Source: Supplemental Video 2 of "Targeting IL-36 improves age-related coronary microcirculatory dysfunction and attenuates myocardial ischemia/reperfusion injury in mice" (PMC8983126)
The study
The authors image the surface of the beating left ventricle in anaesthetised female C57BL/6 mice, adult (2–4 months) or aged (18–19 months), and test what age, ischaemia/reperfusion (IR) injury and IL-36 signalling do in the small coronary vessels.

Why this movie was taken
It compares four conditions, labelled in the frames: adult sham (top left), aged sham (top right), adult IR injury (bottom left), aged IR injury (bottom right). IR means the left anterior descending artery was tied for 45 min, then released; sham is the same surgery without tying. Injected antibodies label neutrophils (green, PE Gr-1; the methods call it anti-Ly-6G, clone RB6-8C5) and platelets (red, APC CD41). Spinning-disk confocal through a stabiliser ring fixed to the ventricle; some heart motion remains. Captures in the study lasted 2 min, repeated every 15 min; the time point, playback speed and scale of this movie are not given. The picture dims at the end.

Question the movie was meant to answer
How do neutrophils and platelets in the coronary microcirculation compare between adult and aged hearts, with and without IR injury?

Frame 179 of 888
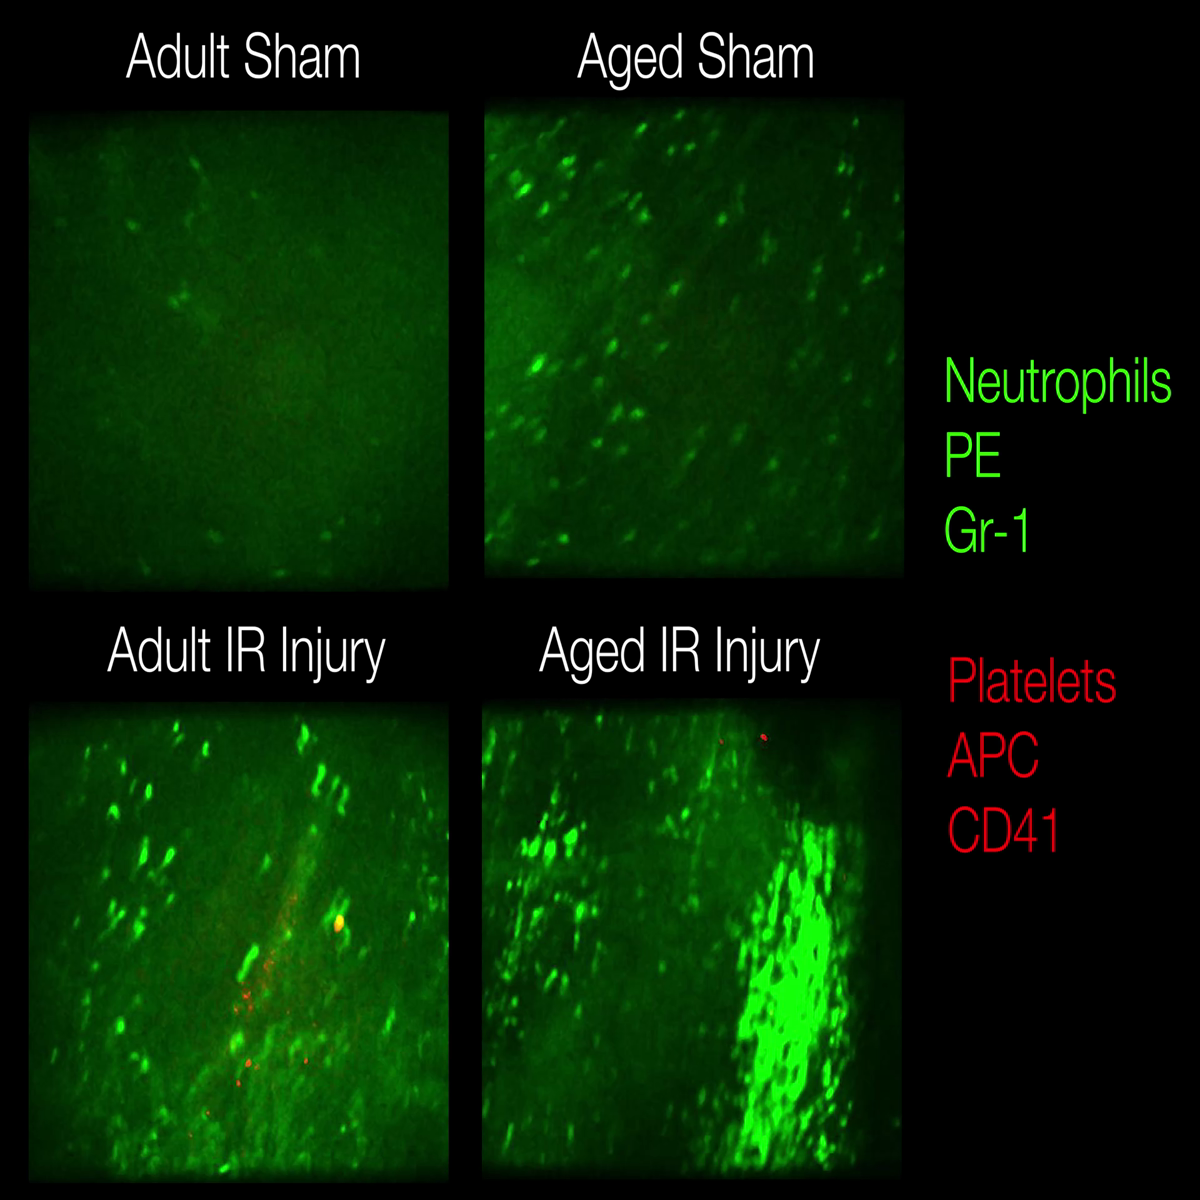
The outer wall of the left ventricle is fed by capillaries about as narrow as a neutrophil, running parallel to the cardiomyocytes and draining into venules. Even sham hearts hold many adherent neutrophils, about 60–70 per field in an earlier series, while platelets rarely stick [PMC6803816]. Ischaemia followed by reflow is known to add neutrophils and to form platelet microthrombi in capillaries; in that series the microthrombi, more than the neutrophils, matched the unperfused areas. The experiment asks whether age worsens this, or starts it without injury.

Already the four hearts differ. The adult sham heart shows only a few faint Gr-1-positive cells, whereas the aged sham heart has many scattered single ones. This fits baseline retention with age, but so faint an adult field may simply be out of focus. After IR, the adult heart carries brighter, often elongated cells aligned in one direction, as expected inside capillaries. CD41-positive platelets lie in a loose track among them, and one spot carries both labels, possibly a platelet–neutrophil aggregate. In the aged IR heart, neutrophils pack into a dense band with narrow unlabelled gaps, probably many adjoining capillaries or a larger vessel filled with cells, though leakage into tissue is possible; few platelets show here.

One frame cannot separate stuck from passing cells, and this Gr-1 clone can also bind Ly-6C on monocytes.

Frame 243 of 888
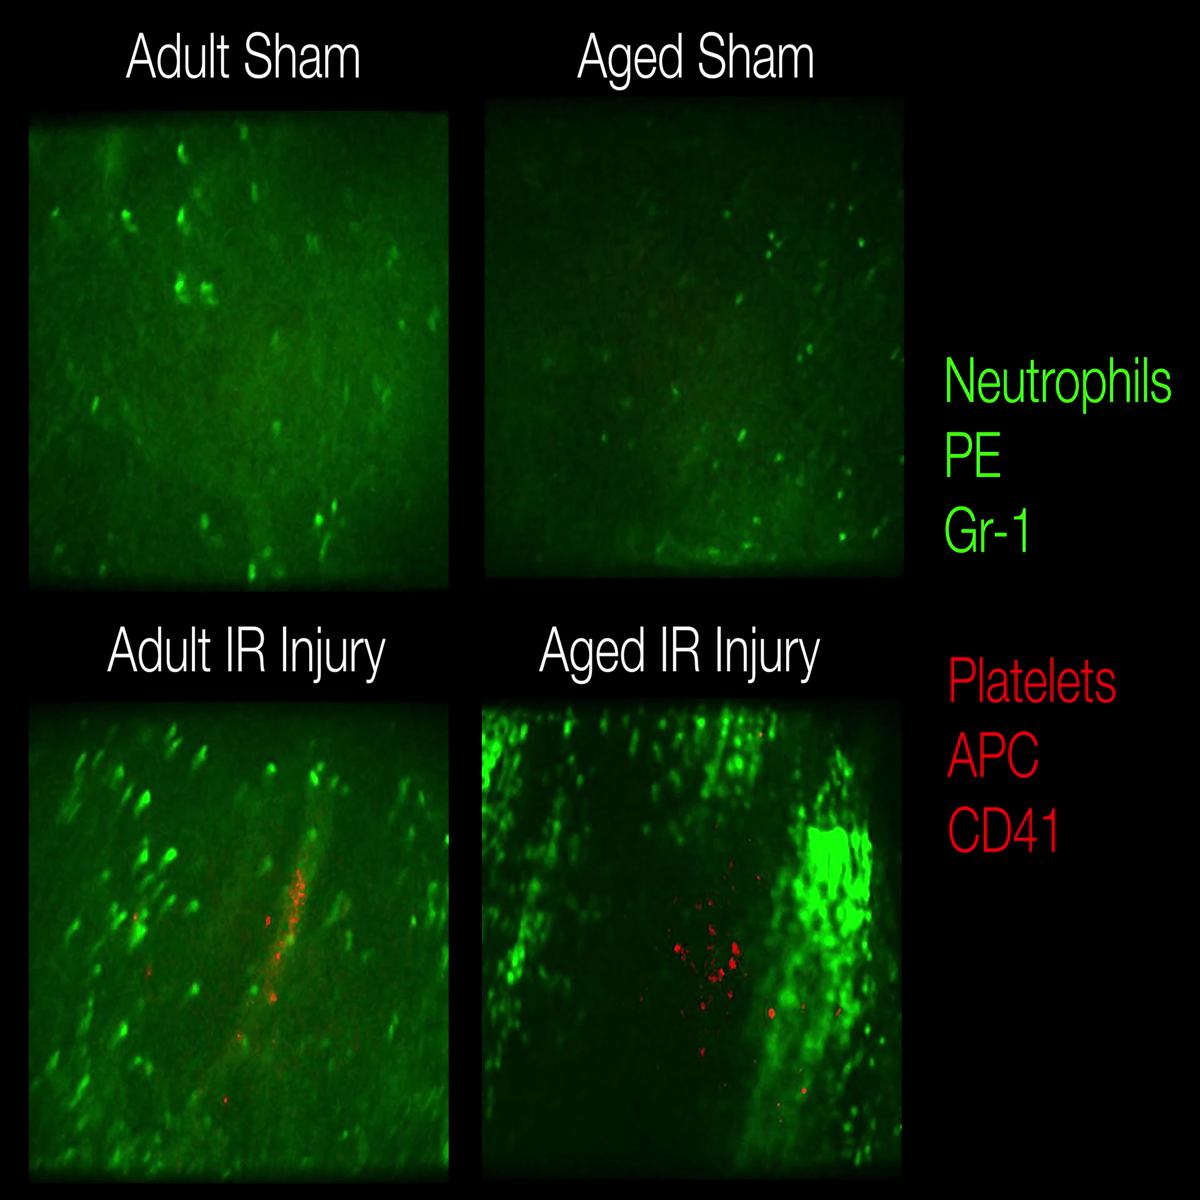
Neutrophils in the aged IR heart are largely held in place. As the heartbeat shifts the imaged plane, the dense band and the cell cluster across from it drop out and return in nearly the same arrangement, which passing cells would not do. This shows firm retention, by adhesion, plugging or both. CD41-positive platelets, sparse before, appear at the band's edge, briefly overlap neutrophils within it, and now form a loose group in neighbouring neutrophil-poor tissue. They may be small aggregates forming in reperfused vessels, though a new view could simply expose existing ones.

In the adult IR heart, platelets repeatedly occupy one straight track, now more continuous, probably along the wall or lumen of a larger vessel. The spot that looked double-labelled is a platelet deposit that stays at one site through almost the whole interval and is merely weak now, so it is retained. A neutrophil shows there in most frames but not all, which leaves aggregation and chance overlap both possible.

The adult sham heart now shows about as many neutrophils as the aged one, so the imaged plane strongly affects these counts. Across the interval, however, the aged heart typically shows about twice as many (a median of 51 against 26).

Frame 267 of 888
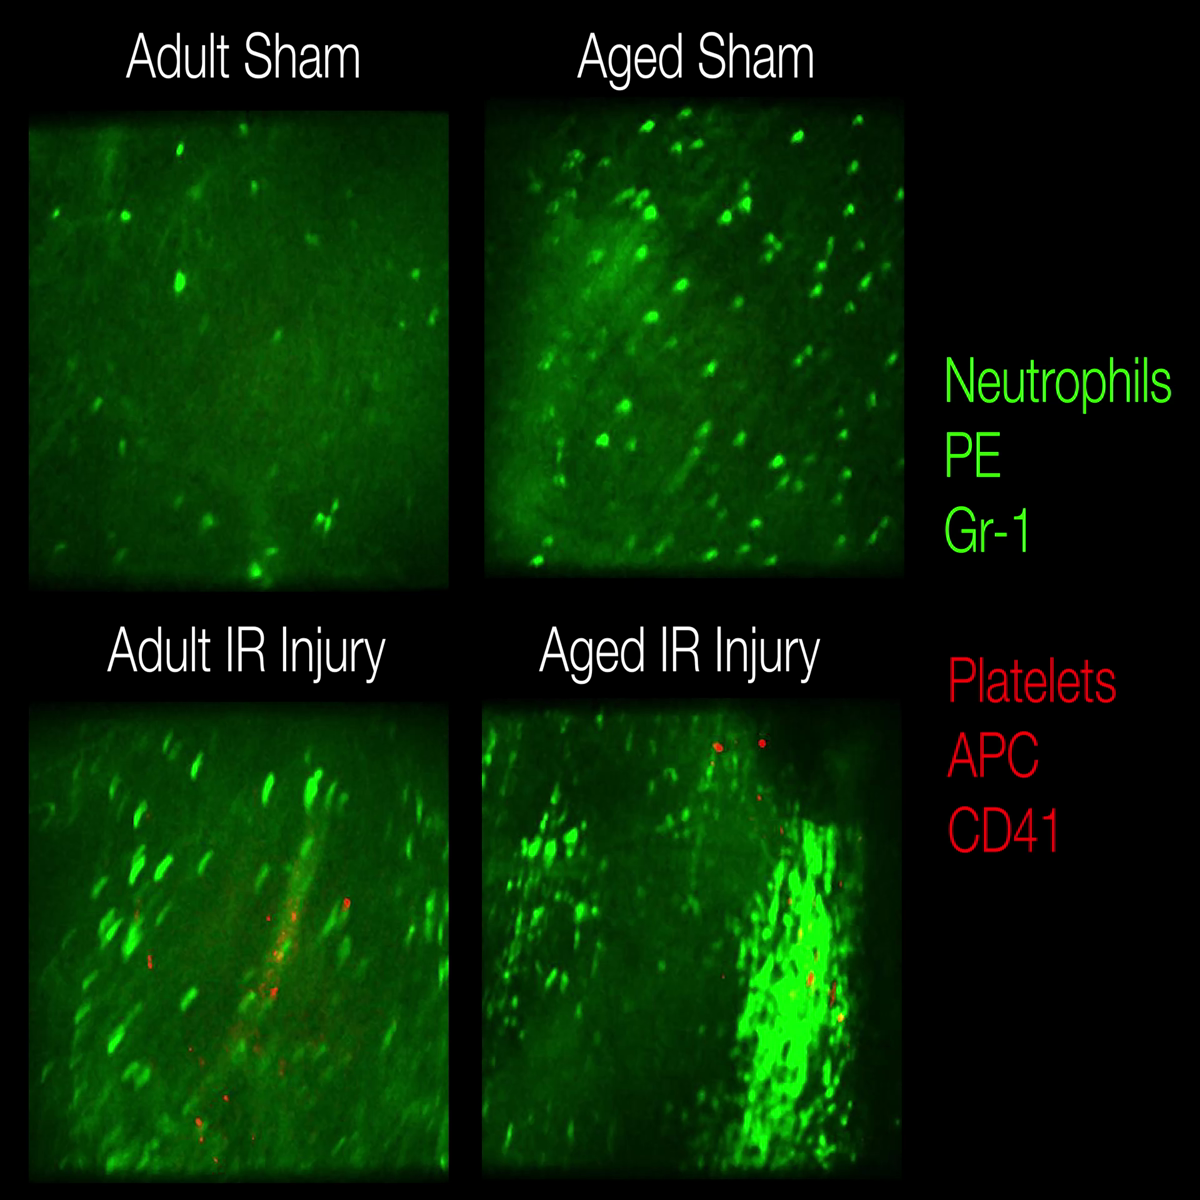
Platelets in the aged IR heart are probably held in place as well. The CD41-positive group beside the neutrophil band vanishes and returns several times in nearly the same spot, at its largest midway through the interval, then shrinks to a few at the band's edge and is lost again. Each showing lasts only a frame or two, which favours existing aggregates passing in and out of view over new ones forming. Other platelets recur as a fixed pair near a smaller neutrophil group and overlap neutrophils within the band, consistent with mixed aggregates, though overlap does not prove binding.

In the adult IR heart, the platelet track persists, and the bright platelet spot beside it keeps its site, at times overlapping Gr-1 signal. Its neutrophils remain separate, elongated and aligned, as in individual capillaries.

The aged sham heart's neutrophils repeatedly return in abundance, with a median of 66 and up to 85, while the adult heart shows a median of 18 and up to about 30, many at the same sites. This again suggests age-related retention without ischaemia, although focus still affects counts.

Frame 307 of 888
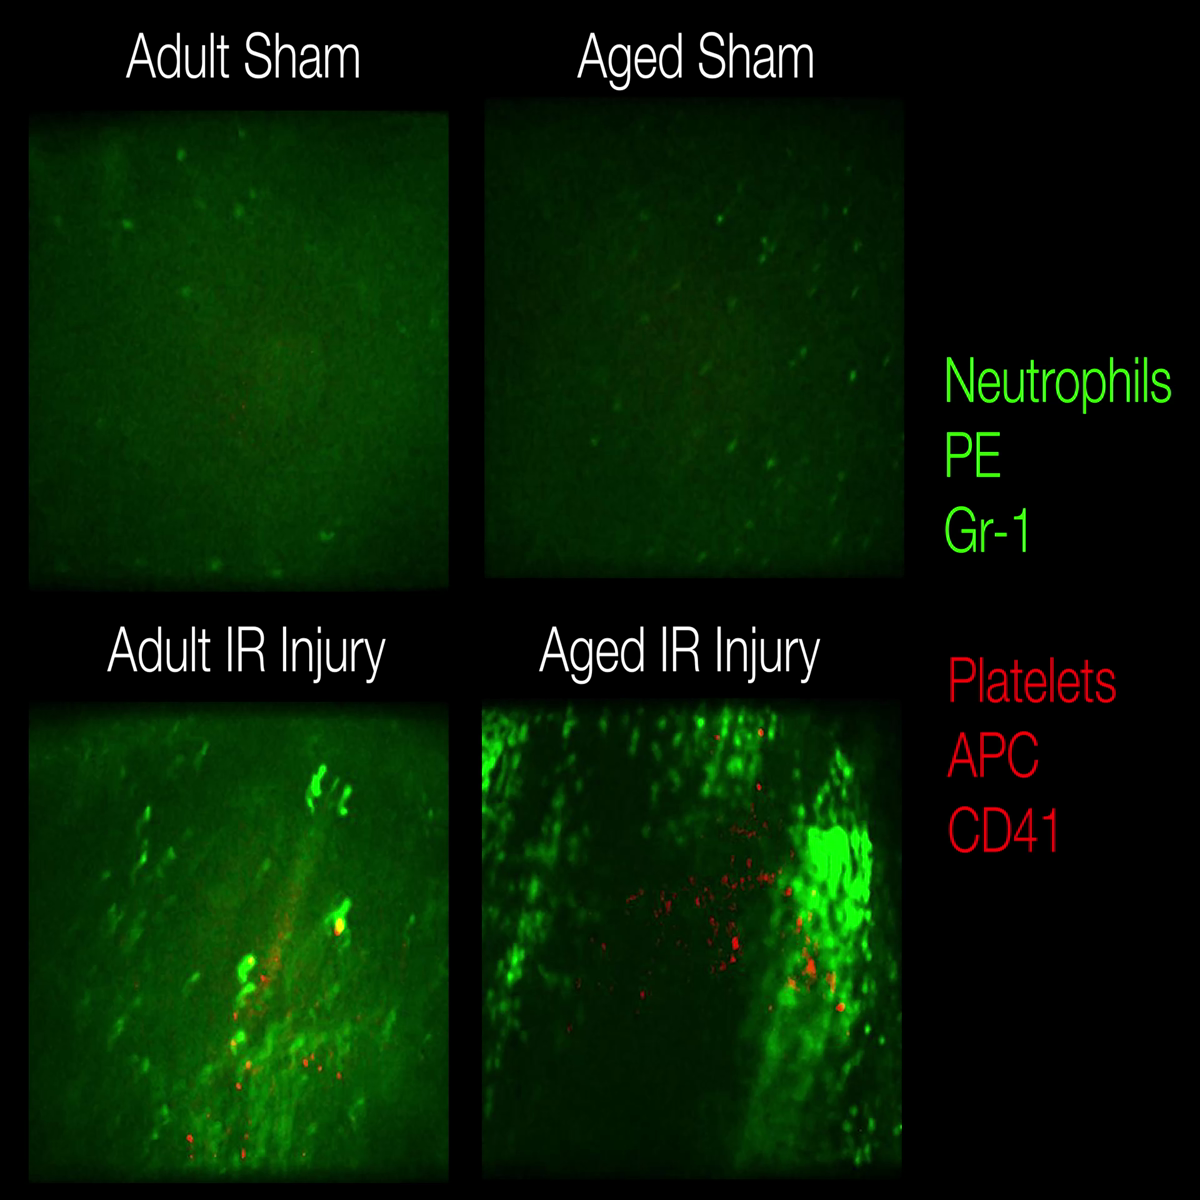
Platelets in the aged IR heart now outline more of the microcirculation. CD41-positive spots extend from the neutrophil band across the neutrophil-poor tissue, some in a row running roughly crosswise to the band, as small aggregates along a branch or venule might. The group was larger still about twenty frames earlier and was lost in between, so motion probably exposes existing aggregates, though new deposition is possible. Larger platelet patches also overlap neutrophils at the band's edge, which could be mixed aggregates. The fixed platelet pair still recurs, and the band persists as its sharpest part shifts.

The adult IR heart also retains cells: a few neutrophils at the upper end of the platelet track keep their places. Beside the track, the bright platelet spot and a neutrophil are both seen in most frames. Each is clearly retained, but they coincide no more often than two such persistent neighbours would by chance, so their overlap does not show binding. More neutrophils and platelets appear near the track's lower end, probably because that region comes into view.

Both sham hearts fade and recover with motion; when sharp, the aged heart still holds more neutrophils.

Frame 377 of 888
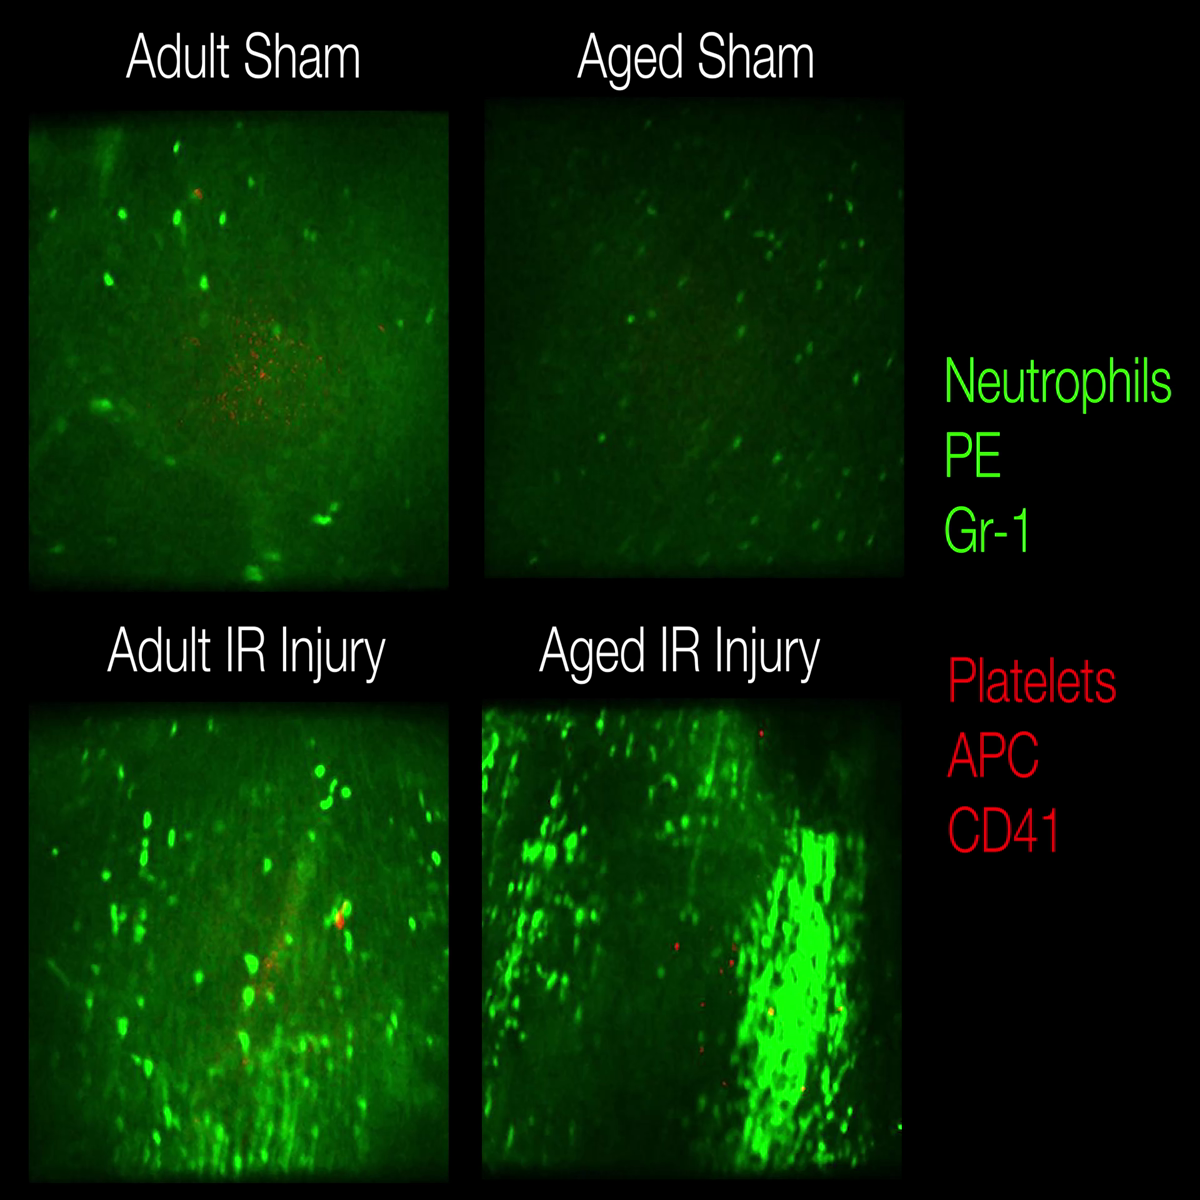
Neutrophils in the aged IR heart stay lodged: through repeated shifts of the heart, the dense band and the opposite group return to the same arrangement. With the band sharp along most of its length, its cells line up in closely spaced rows, which fits neighbouring cell-filled capillaries better than leakage. Whether flow is blocked is not shown; in a related series adherent neutrophils did not coincide with the unperfused areas [PMC6803816]. Platelets spread beside the band again, then nearly vanish, supporting existing aggregates moving in and out of view. A faint crosswise streak appears near the earlier platelet row when the lower band is sharpest, probably a branch vessel.

In the adult IR heart, the platelet views from about frame 305 repeat those shown 148 frames earlier while the neutrophil views move on, so a platelet spot abutting its neutrophil is now no evidence of contact. The retained neutrophils look compact and rounded at the same sites, so their earlier elongation was at least partly heart motion, not squeezing in capillaries.

The adult sham heart also shows several bright neutrophils. Its fine central CD41 specks repeat the view of frame 187 and sit where the platelet label is best detected, so they may be background; one brighter spot among the upper cells has kept its site since early on and is probably a lodged platelet. The aged sham heart still has more, though dimmer, neutrophils.

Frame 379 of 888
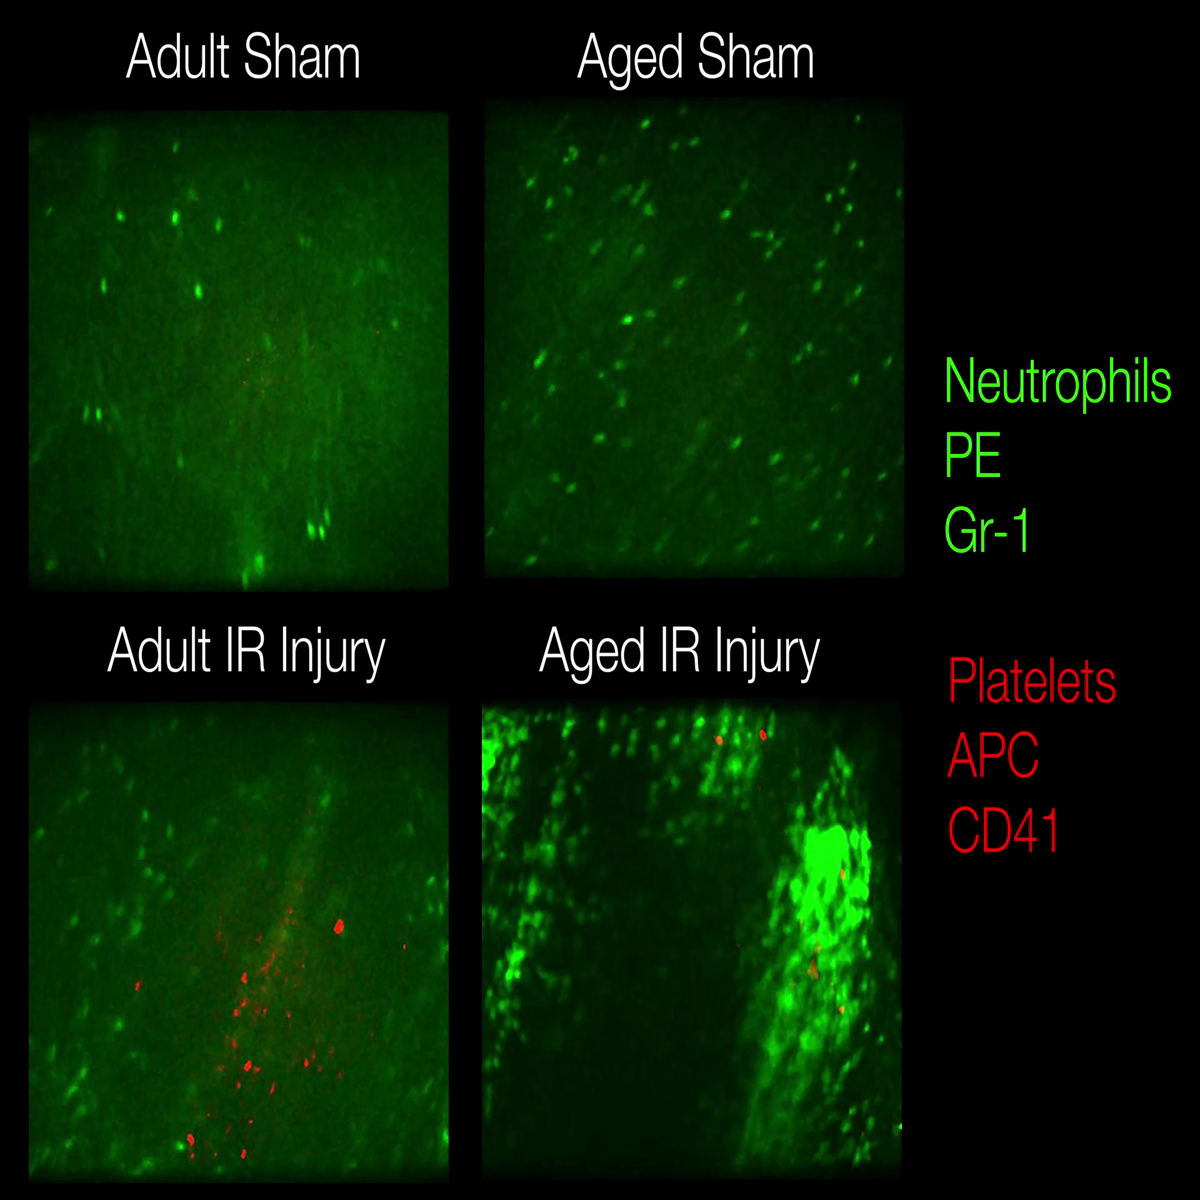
Over these two frames the hearts mostly present different views of the same stationary cells, since so many could hardly be recruited or released this quickly. In the adult IR heart most neutrophils drop out of focus while CD41-positive platelets become plentiful along and beyond the lower track. Those platelets are a repeat of the view about 148 frames earlier, so they are existing small deposits, not an accumulation. The bright platelet spot beside the track stays put without its neutrophil, which says nothing about whether the two are bound, because the two labels no longer show the same moment.

In the aged IR heart the neutrophil band persists, now sharpest at its upper end, where tightly packed, partly blurred cells merge into a nearly continuous mass. The fixed platelet pair returns, and one platelet spot within the band keeps its place, supporting retention there.

The aged sham heart's neutrophils brighten at the same sites and clearly outnumber the adult's, which also largely hold position. The adult's CD41 specks nearly vanish, so they are poor evidence of platelet deposition.

